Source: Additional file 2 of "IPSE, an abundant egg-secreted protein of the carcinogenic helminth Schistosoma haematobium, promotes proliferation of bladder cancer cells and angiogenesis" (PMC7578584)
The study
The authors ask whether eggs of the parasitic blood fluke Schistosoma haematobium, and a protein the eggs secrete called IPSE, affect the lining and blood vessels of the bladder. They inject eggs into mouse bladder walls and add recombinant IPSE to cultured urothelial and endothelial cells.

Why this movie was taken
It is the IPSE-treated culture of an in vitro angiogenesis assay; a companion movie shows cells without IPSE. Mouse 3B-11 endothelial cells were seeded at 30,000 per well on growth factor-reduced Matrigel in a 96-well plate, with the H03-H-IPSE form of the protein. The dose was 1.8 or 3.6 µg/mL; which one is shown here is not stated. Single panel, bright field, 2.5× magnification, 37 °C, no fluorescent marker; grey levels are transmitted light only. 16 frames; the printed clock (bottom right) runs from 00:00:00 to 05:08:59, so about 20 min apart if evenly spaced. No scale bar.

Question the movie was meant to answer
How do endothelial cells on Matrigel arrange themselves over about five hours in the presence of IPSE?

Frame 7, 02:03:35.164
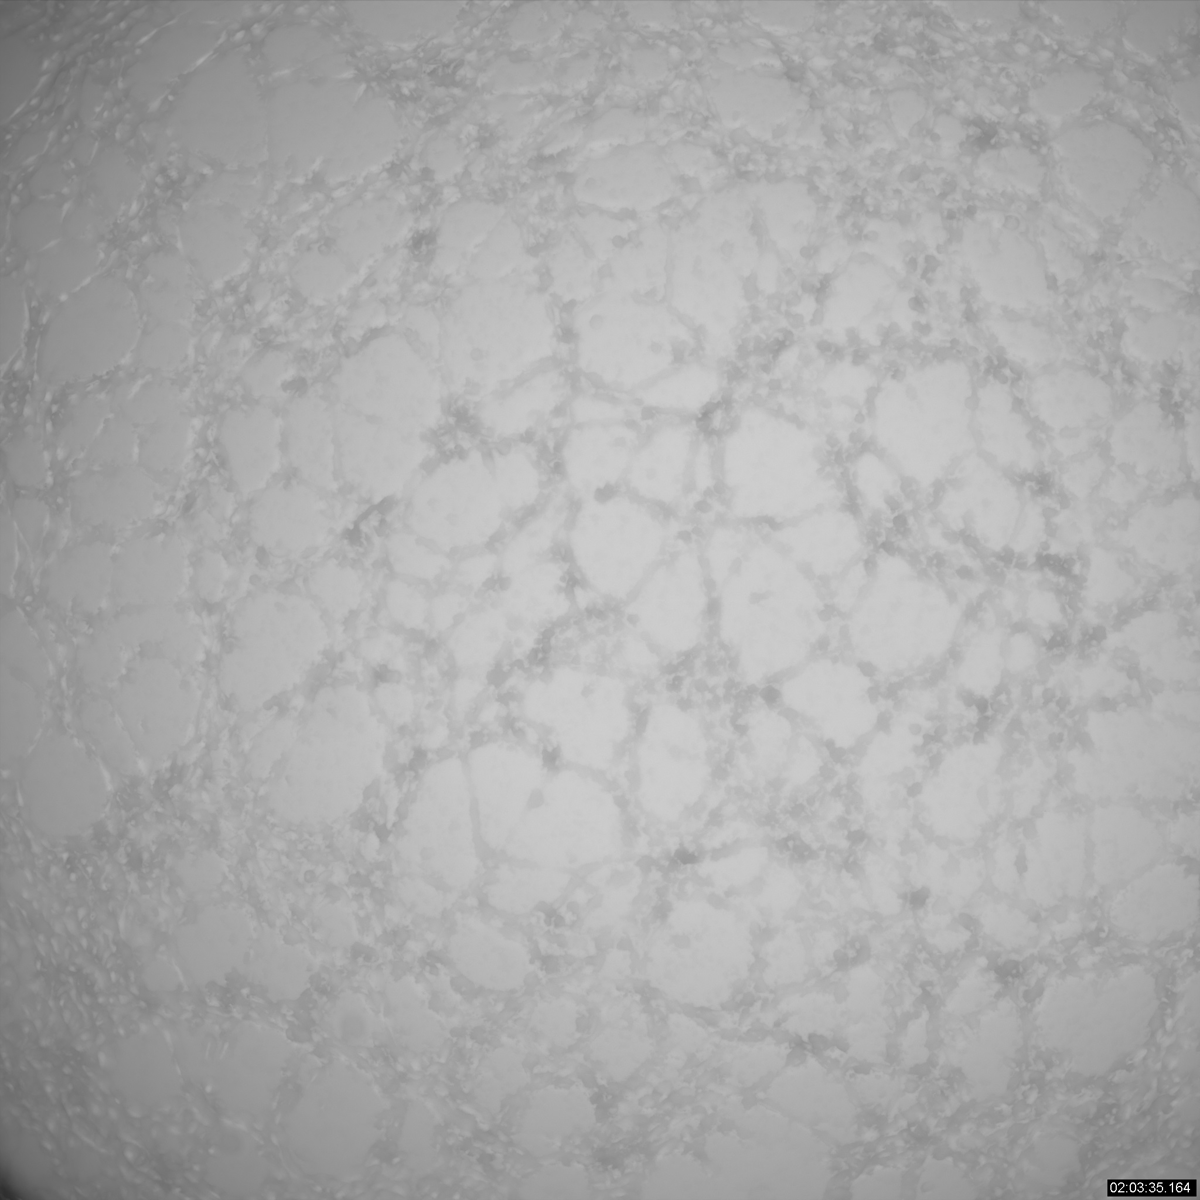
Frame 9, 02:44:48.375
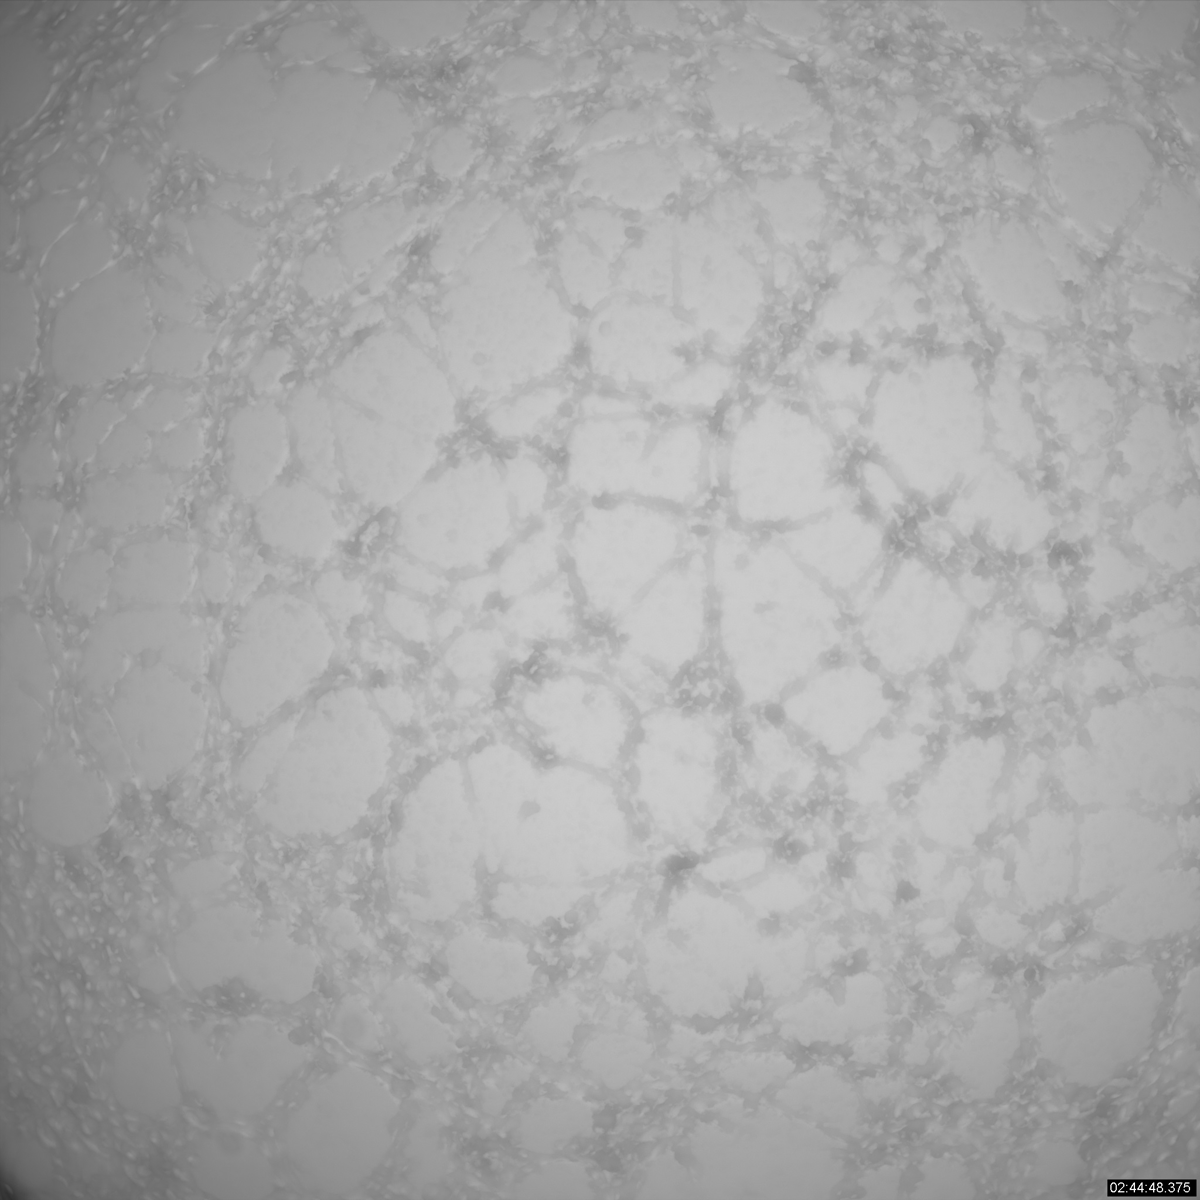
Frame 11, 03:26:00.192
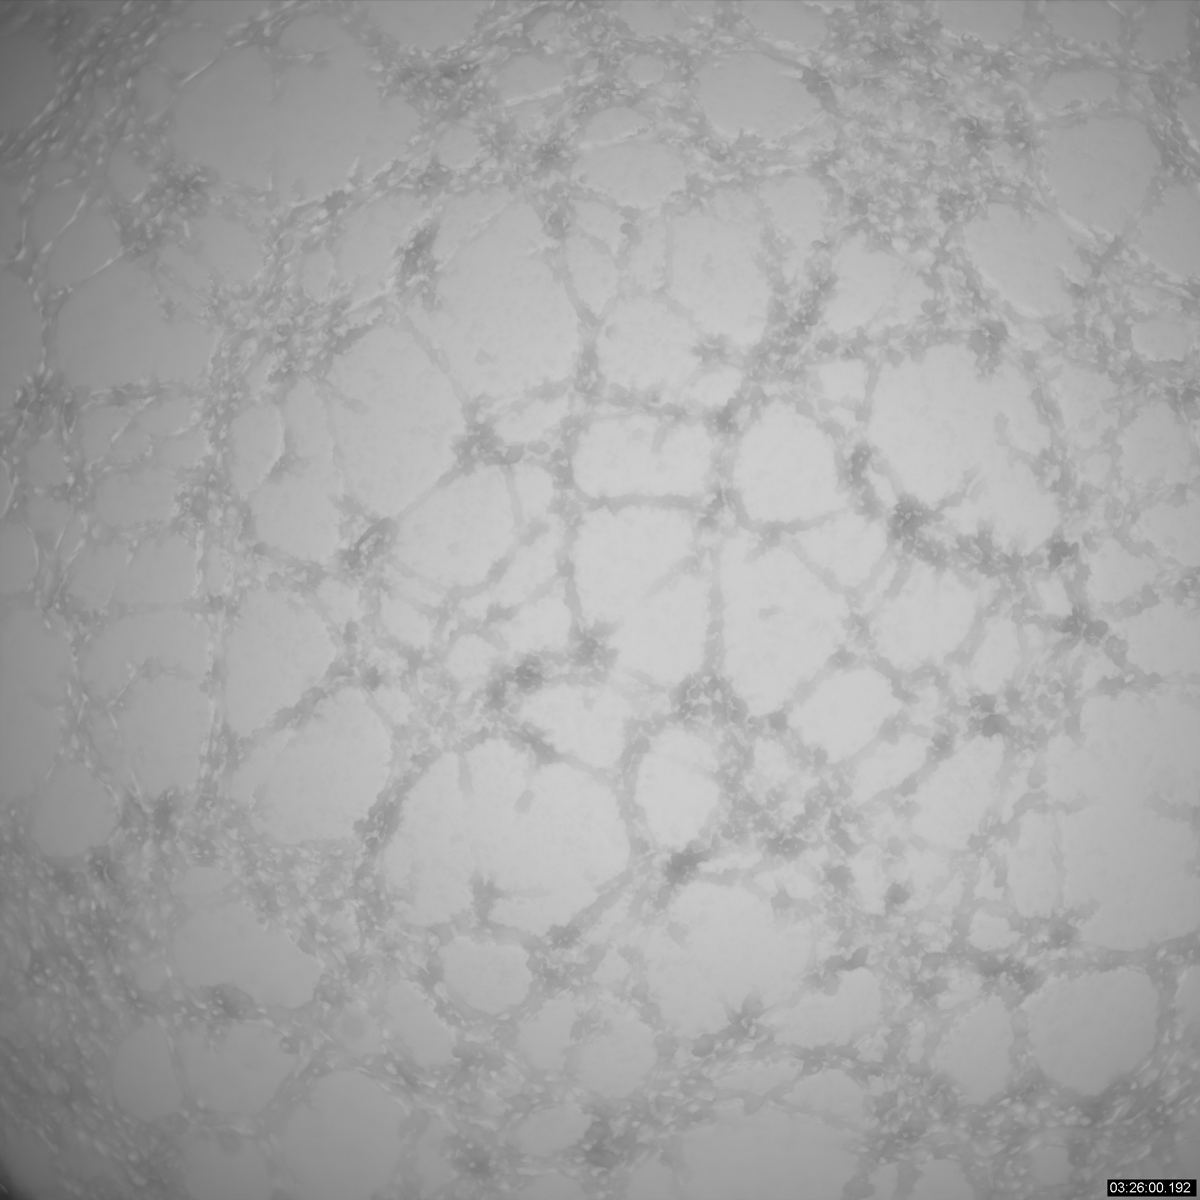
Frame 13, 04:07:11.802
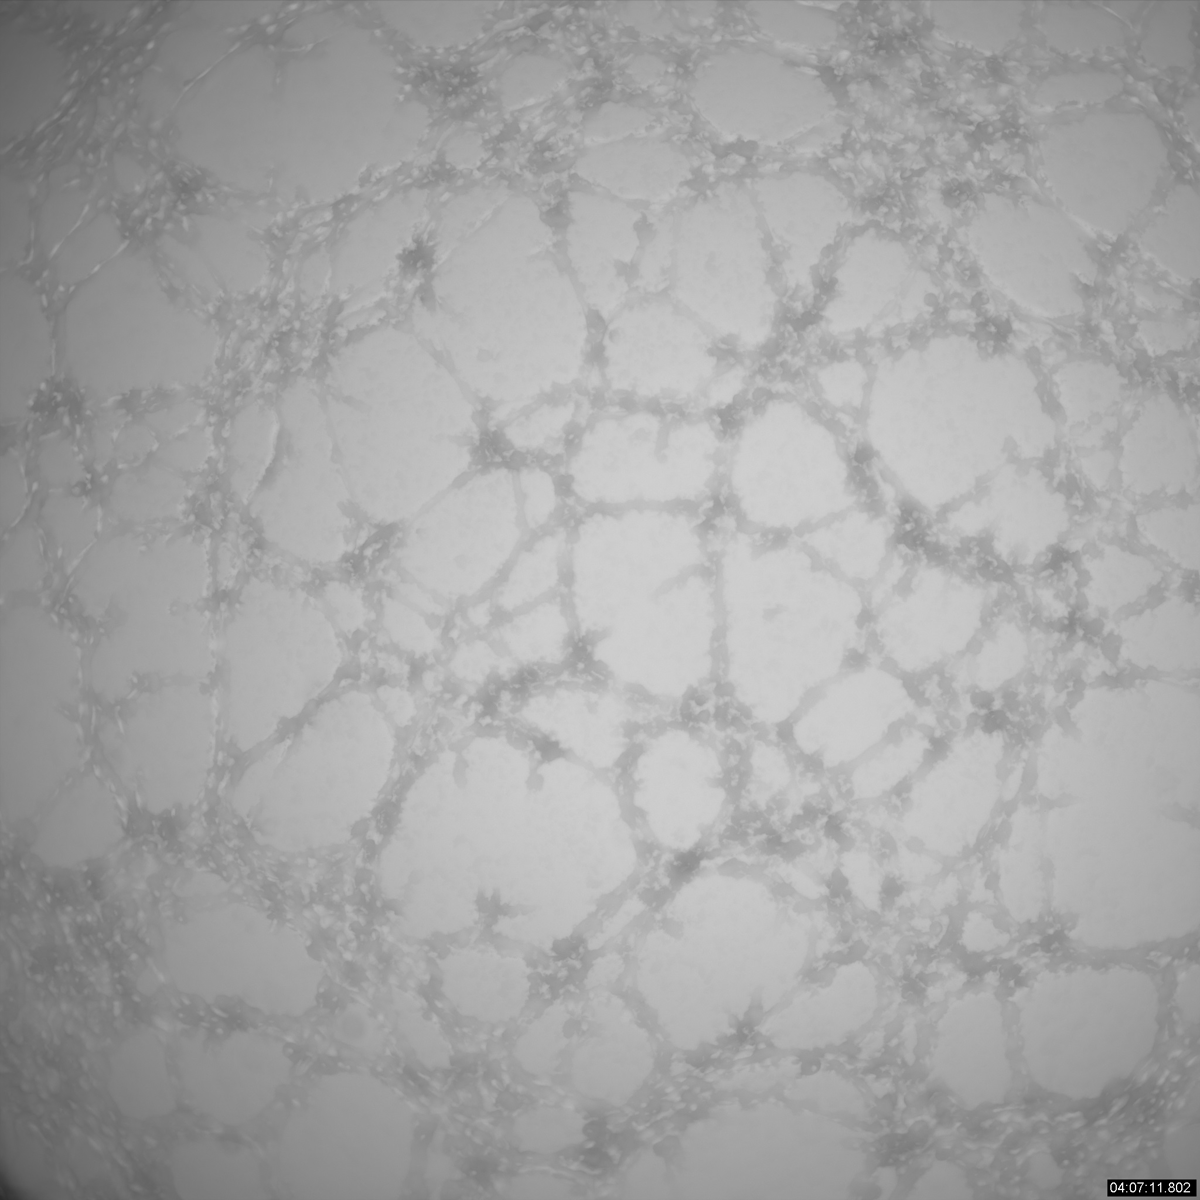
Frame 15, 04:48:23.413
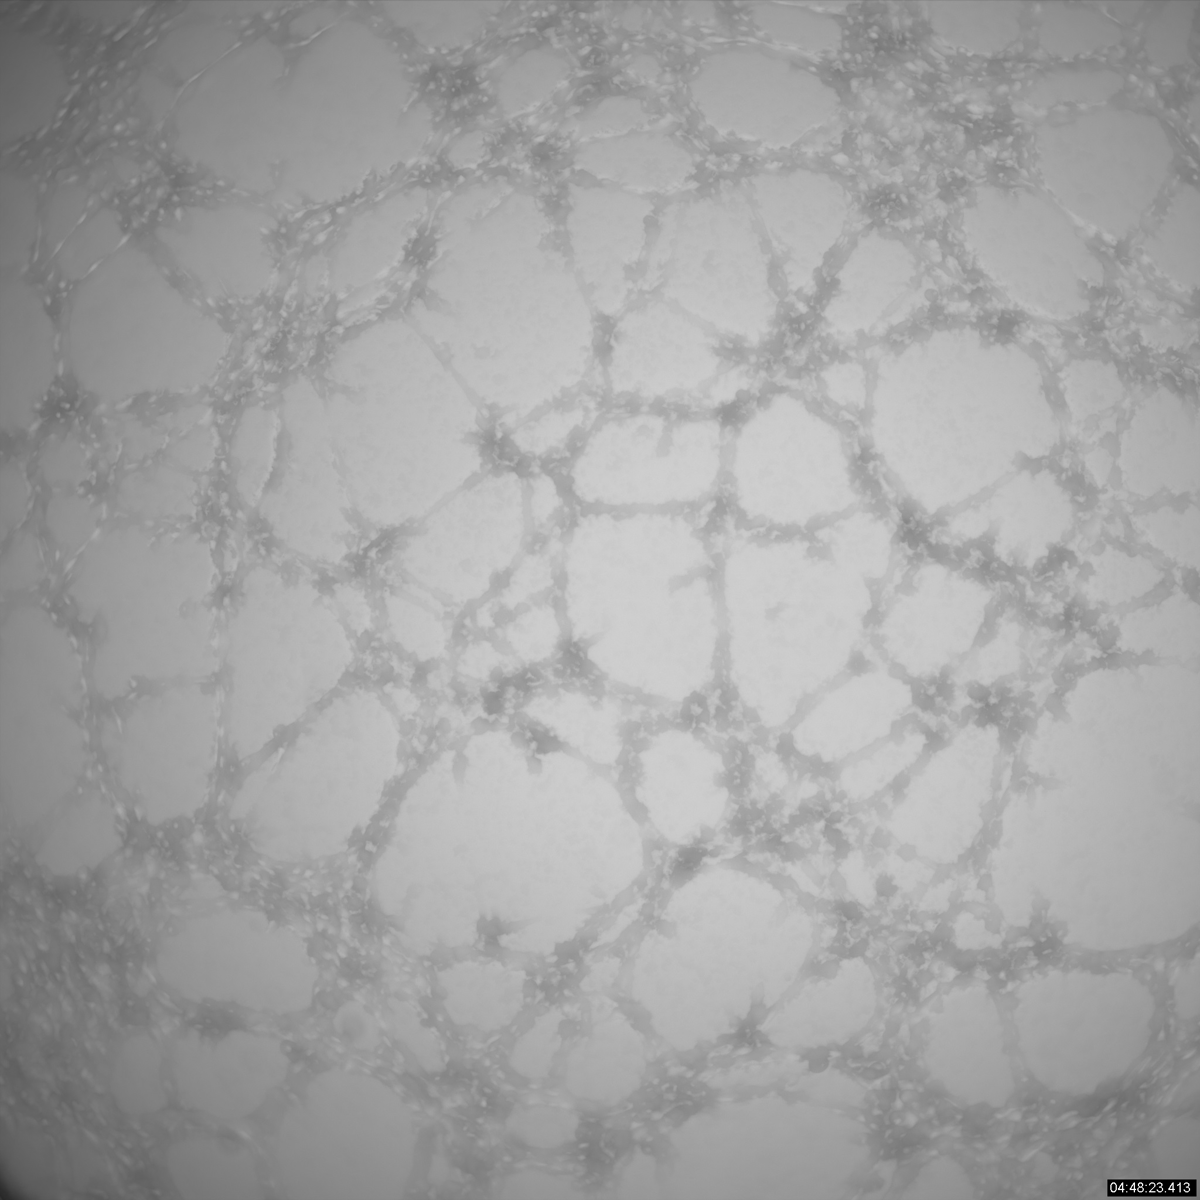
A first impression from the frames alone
Gel keeps moving outward under cords that hardly move. Frames and earlier tracking: fine gel texture inside the meshes moves toward the surrounding cords from about 2 h to the end, by a fifth or more in 40 min at peak, while most thick central cords hold their relative positions. Inference: if the mesh outline is nearly fixed while its floor stretches, gel must pass beneath the cords, pile up there, thin in the mesh or be degraded. The cords would then act as sinks that reel matrix in, and the slowing at the end could mean the gel is stiffening or running out of slack. Matrix recruitment by traction is known; a continuing flow past stationary cords is the part worth measuring.

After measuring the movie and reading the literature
Cell cords slowly reel in the surrounding gel
In two cultures of blood-vessel cells on soft gel, one with and one without the parasite protein, the bare gel beside the cell cords moves toward them faster than the cord edges draw back, as expected if the cords gather gel beneath or against themselves.

Limits first. These are two wells, one with IPSE and one without, seen in transmitted light in one plane. Beads, z-stacks, a cell-free gel and a contractility inhibitor would be needed to show where the gel goes and what drives it; none exists here. The claim that the cords hardly move fails: their edges retreat in 6 of 7 main meshes, at about half the speed of the gel.

Endothelial cells on basement-membrane gel gather into cords around bare, polygonal meshes. Fine texture in the meshes tracks well and spreads away from the interior of each mesh. Median areal strain peaks near 10% per 20-minute frame around frame 10, while the cords show almost no net strain. The tracker recovers imposed strains and scrambling positions abolishes the signal. Drift is present but uniform, and a focus or magnification change could not give each mesh its own centre of expansion. Before frame 8 too few meshes are measurable to fix the onset.

The useful part is slip. Measured along the same rays, gel beside the cord outran the cord edge in 7 of 7 main meshes and 39 of 42 mesh-frames, by 0.55-1.14 px per frame. Over 103 minutes gel area stretched 1.46-1.74 fold and outlines 0.94-1.29 fold, again 7 of 7.

Without IPSE, 5 of 5 measurable meshes and 26 of 30 mesh-frames agree. Other control measures are weaker: stretch exceeds outline in 3 of 4 meshes, relative position clearly rises in 1 of 4, and a small pooled sample near the edge showed no slip. The behaviour is not specific to the parasite protein.

The modest late slowing is not evidence for stiffening: among matched main meshes 4 of 7 slow and 3 of 7 speed up, while 4 of 4 control meshes slow. Whether gel passes beneath the cords or compacts in the last few pixels beside them is inferred, not seen.

The source paper uses the assay to count meshes, segments and junctions; no figure shows it. The literature supplies the answer: on bead-loaded Matrigel endothelial cells gather matrix directly beneath themselves, largely irreversibly (PMC6327038), and a modelling paper notes reports of cells pulling matrix underneath (PMC4133044). A third paper describes co-movement and creep (PMC6834294).

Verdict: a genuine, measurable instance of known matrix recruitment. Only the gel-to-edge speed ratio, roughly two to one, was not found in the passages read.

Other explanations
1. Co-movement of gel and cords (PMC6834294). For: edges move out in 6/7 main meshes, at about half the gel speed; control (775,735) by whole-mesh stretch. Against: per-mesh slip 7/7 and 5/5. About 0.1 as the whole story.
2. Gel compacts in a narrow rim at the edge instead of passing beneath. For: nothing within about 6 px is resolved; in the control the pooled speed falls toward the edge. Against: in main, speed does not fall toward the edge down to 6-9 px, although windows there abut the edge. About 0.35, compatible with traction.
3. Focus, magnification or stage drift. Both movies drift by 1-2 px/frame early. Against: drift cancels in strain and in cord-relative speeds; from frame 8 the expansion centres lie about 0.4-0.7 mesh radius from each mesh's own centre while cords show almost no strain. Under 0.03.
4. Tracking artefact. Against: null and synthetic tests. For: crude unchained matching failed in some meshes. Under 0.05.
5. Texture is a surface film or cell residue rather than bulk gel. Not excluded in transmitted light; about 0.15.
6. Matrix degradation. Untestable here; would not by itself move texture outward. Under 0.1.

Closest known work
Nearest: PMC6327038 (opened by keyword). HUVEC on Matrigel with embedded fluorescent microspheres recruit matrix while the network assembles, giving dense matrix directly beneath cells that mirrors the network, largely permanent after lysis; on DexMA fibres bead displacement keeps rising linearly after the network stabilises. Same: reeling in of matrix, continued motion. Differs: other cells; in the passages read, no comparison of gel speed with mesh-edge speed. Left as new: only that speed ratio.
PMC6834294 (opened by keyword): ECM features tracked around holes in several cell types on Matrigel; elastoplastic creep with co-movement of cells and ECM. Same: ECM moves as holes grow. Differs: co-movement rather than slip.
PMC4133044 (opened by keyword): modelling paper stating that endothelial cells have been reported to pull matrix underneath them, and describing viscous traction models. Same: mechanism. Differs: no such measurement.

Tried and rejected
A check timed out; rerun in a check. Threshold-segmented outlines seemed to shrink slightly and were not relied on, because cord contrast rises through the movie; edge-profile and ray measures show retreat. Automatic selection gave no usable control mesh, so control seeds were hand-chosen; two of six had too few long tracks. Unchained whole-window matching was too crude in several meshes. Late stiffening was tested by matched meshes and not supported in main: 4 of 7 slow; control 4 of 4 slow. The last control mesh of a check ended in a script error for lack of gel points. Well-edge scale fit not used: short arcs, well diameter not given.

